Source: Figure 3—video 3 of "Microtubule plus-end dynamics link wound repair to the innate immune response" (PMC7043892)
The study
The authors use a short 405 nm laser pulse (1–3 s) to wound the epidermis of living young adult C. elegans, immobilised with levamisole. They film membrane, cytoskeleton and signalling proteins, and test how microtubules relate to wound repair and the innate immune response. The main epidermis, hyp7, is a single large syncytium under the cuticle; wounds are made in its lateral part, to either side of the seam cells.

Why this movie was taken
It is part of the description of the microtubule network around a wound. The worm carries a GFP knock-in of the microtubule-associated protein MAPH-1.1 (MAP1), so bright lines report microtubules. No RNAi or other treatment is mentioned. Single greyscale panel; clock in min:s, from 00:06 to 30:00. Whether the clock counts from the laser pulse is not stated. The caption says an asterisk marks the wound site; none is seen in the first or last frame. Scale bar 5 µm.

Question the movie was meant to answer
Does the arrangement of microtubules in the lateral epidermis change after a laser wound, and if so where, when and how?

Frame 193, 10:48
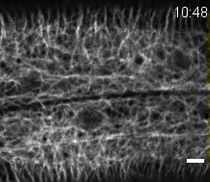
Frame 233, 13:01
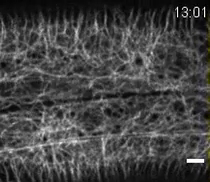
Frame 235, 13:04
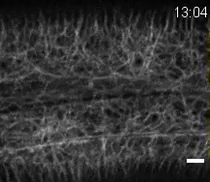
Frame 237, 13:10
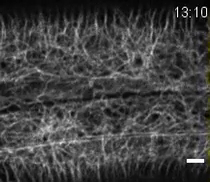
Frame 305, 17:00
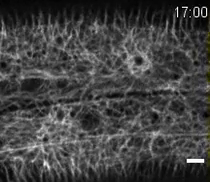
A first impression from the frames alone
Microtubules enrich beside the lower wound first, then condense into a ring around it. Seen: from about 10:20 to 17:11 the densest mesh at the lower wound is a broad patch centred several micrometres from the core toward the flank, not a collar. Between 17:11 and 18:01 a narrow bright band appears around the core while the patch looks weaker. Five or more minutes of off-centre enrichment followed by condensation in under a minute does not fit steady capture at the margin. Inference: an eccentric pool may form first (local nucleation, or polymer swept in) and then be gathered by sliding, motor transport or actin contraction. The upper wound builds its collar centred on its core, so the eccentric step is not obligatory. Focus drift is a rival, because nuclei sharpen over the same minutes.

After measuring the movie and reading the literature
Lopsided microtubule mesh precedes ring around one wound
At one laser wound in worm skin the microtubule mesh is denser on the side away from the seam for several minutes and the ring fills there first; a real quick step completes the ring near 17 to 18 min, but it is under a fifth of the ring's growth and no inward sweeping of the patch was detected.

No test here can show mechanism: there is no z-stack, photoconversion or actin channel in this animal, and the claimed sequence rests on one wound.

A laser wound clears microtubules from a zone a few micrometres wide, and mesh then refills it. The first reader saw, at the lower of two wounds, an off-centre patch that condensed into a ring within a minute. The patch is real and the quick step is real, but the step completes a ring that was already mostly built.

At frames 185-232 mesh 9-15 px towards the flank is about 1.7 times distal mesh, against about 1.0 seamward; the excess is centred 1.7 µm flankward. The upper wound is almost centred in the same frames. Some of this predates the wound: frame 1 has 1.2 on the flank and 0.8 seamward at that distance.

On the flank, a ring peak 2 µm from the core coexists with the patch peak by frames 217-232 and strengthens while the patch fades; neither travels continuously. Near frame 313 the whole ring makes its largest gain of 26 separate one-minute windows, while the upper ring does not step. The seam-side octant jumps from 1.31 to 1.94 between frames 309 and 317, before the focus jump at 322. Yet the event supplies only 18% of the ring's rise to that point.

Gathering of the patch is not supported. In the short window loss (32) and gain (43) are compatible, which favours it; over the longer span they are 73 and 139, the patch later recovers, and fluctuations are uncorrelated. Optical flow finds no inward drift, although an imposed 19 nm/s is recovered; only seven pairs cover the key minute. Patch weakening partly coincides with an earlier focus jump.

I favour uneven refilling shaped by the nearby seam, at about 60%. Two results weaken it: at ring radius the seam side was not poorer before wounding, and flank leads seam at only two of three wounds; the tubulin-movie wound goes the other way. The fast step also exceeds steady refilling. None of four other movies shows patch, then ring, though actin at another wound gathers on one side first.

The paper's Figure 3D appears by eye to show this very wound, patchy at 16:00 and ringed at 17:00, under a TBB-2::GFP label. The text describes a knitting web with orthoradial microtubules. Figures 2 and 8 and supplements show closing rings or timing, without this asymmetry. What remains new is a measurement at one wound, so interest is low.

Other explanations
1. Patch polymer gathered into the ring (about 12%). Needs inward movement and matched loss and gain. For: a real fast step; between 291-308 and 312-323 the ring gains 43 area-weighted units and the patch loses 32. Against: from 185-232 to 312-323 gain is 139, loss 73; afterwards both rise; high-pass correlation -0.005 (p=0.94, but frames 316-324 were excluded from that test); no inward flow, whereas 4 µm in a minute needs about 70 nm/s. Limits: only 7 image pairs cover 305-320 (flank -0.5±2.1, ring -2.2±1.5, unmatched regions -0.4 to -2.8); mean flow misses opposed sliding of filaments and unbound GFP; the positive control was about 19, not 70, nm/s.
2. Focus or depth difference (about 15% as main cause; certainly contributes). For: focus jumps at 233-236 and 322-323, the patch falls at the first, and about a third of the ring step comes after the second. Against: seam octant rises at 309-317; lower nucleus steady (47.6 to 47.7) and upper ring flat then. A gradual local tilt cannot be excluded.
3. Local nucleation of an off-centre pool (about 8%): untestable with this label.
The rest (about 5%) is other.

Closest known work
PMC7043892 (source; opened) is nearest: Fig 3D pictures patchy web then ring at what looks like the same wound; EB1 and actin rings close inward. Left as new: only the measured lopsidedness, arc order and fast completion at one wound.
PMC5053806 (Chuang 2016; opened in passages): epidermal microtubule organisation, EB1 comets and wound repair; no patch-to-ring sequence in those passages.
PMC7855202 (review; opened in passages): actin ring closure; says the microtubule role remains little understood.
PMC6636100 (HeLa wounds; abstract only, not opened): actin.
Mandato and Bement 2003 (Xenopus oocyte) is cited by the source; not found in search and not read.

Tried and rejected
Transfer from patch to ring: sizes match only in the short window. Anticorrelation: none. Inward optical flow: none, with a positive control. Focus as cause of the seam-side step: disfavoured on timing; as part of patch weakening: kept. General bleaching: signals divided by distal mesh. My own earlier claims corrected: I had used overlapping windows (rank 20 of 455) to play down the fast step; non-overlapping windows make it the largest of 26. 'Seam side last' as a rule of anatomy: rejected, 2 of 3 wounds at best. Core tracking in a large window jumped to other holes; a fixed centre was used, local check within about 1-2 px. The first centre for the tubulin movie was 6 px off and was redone.

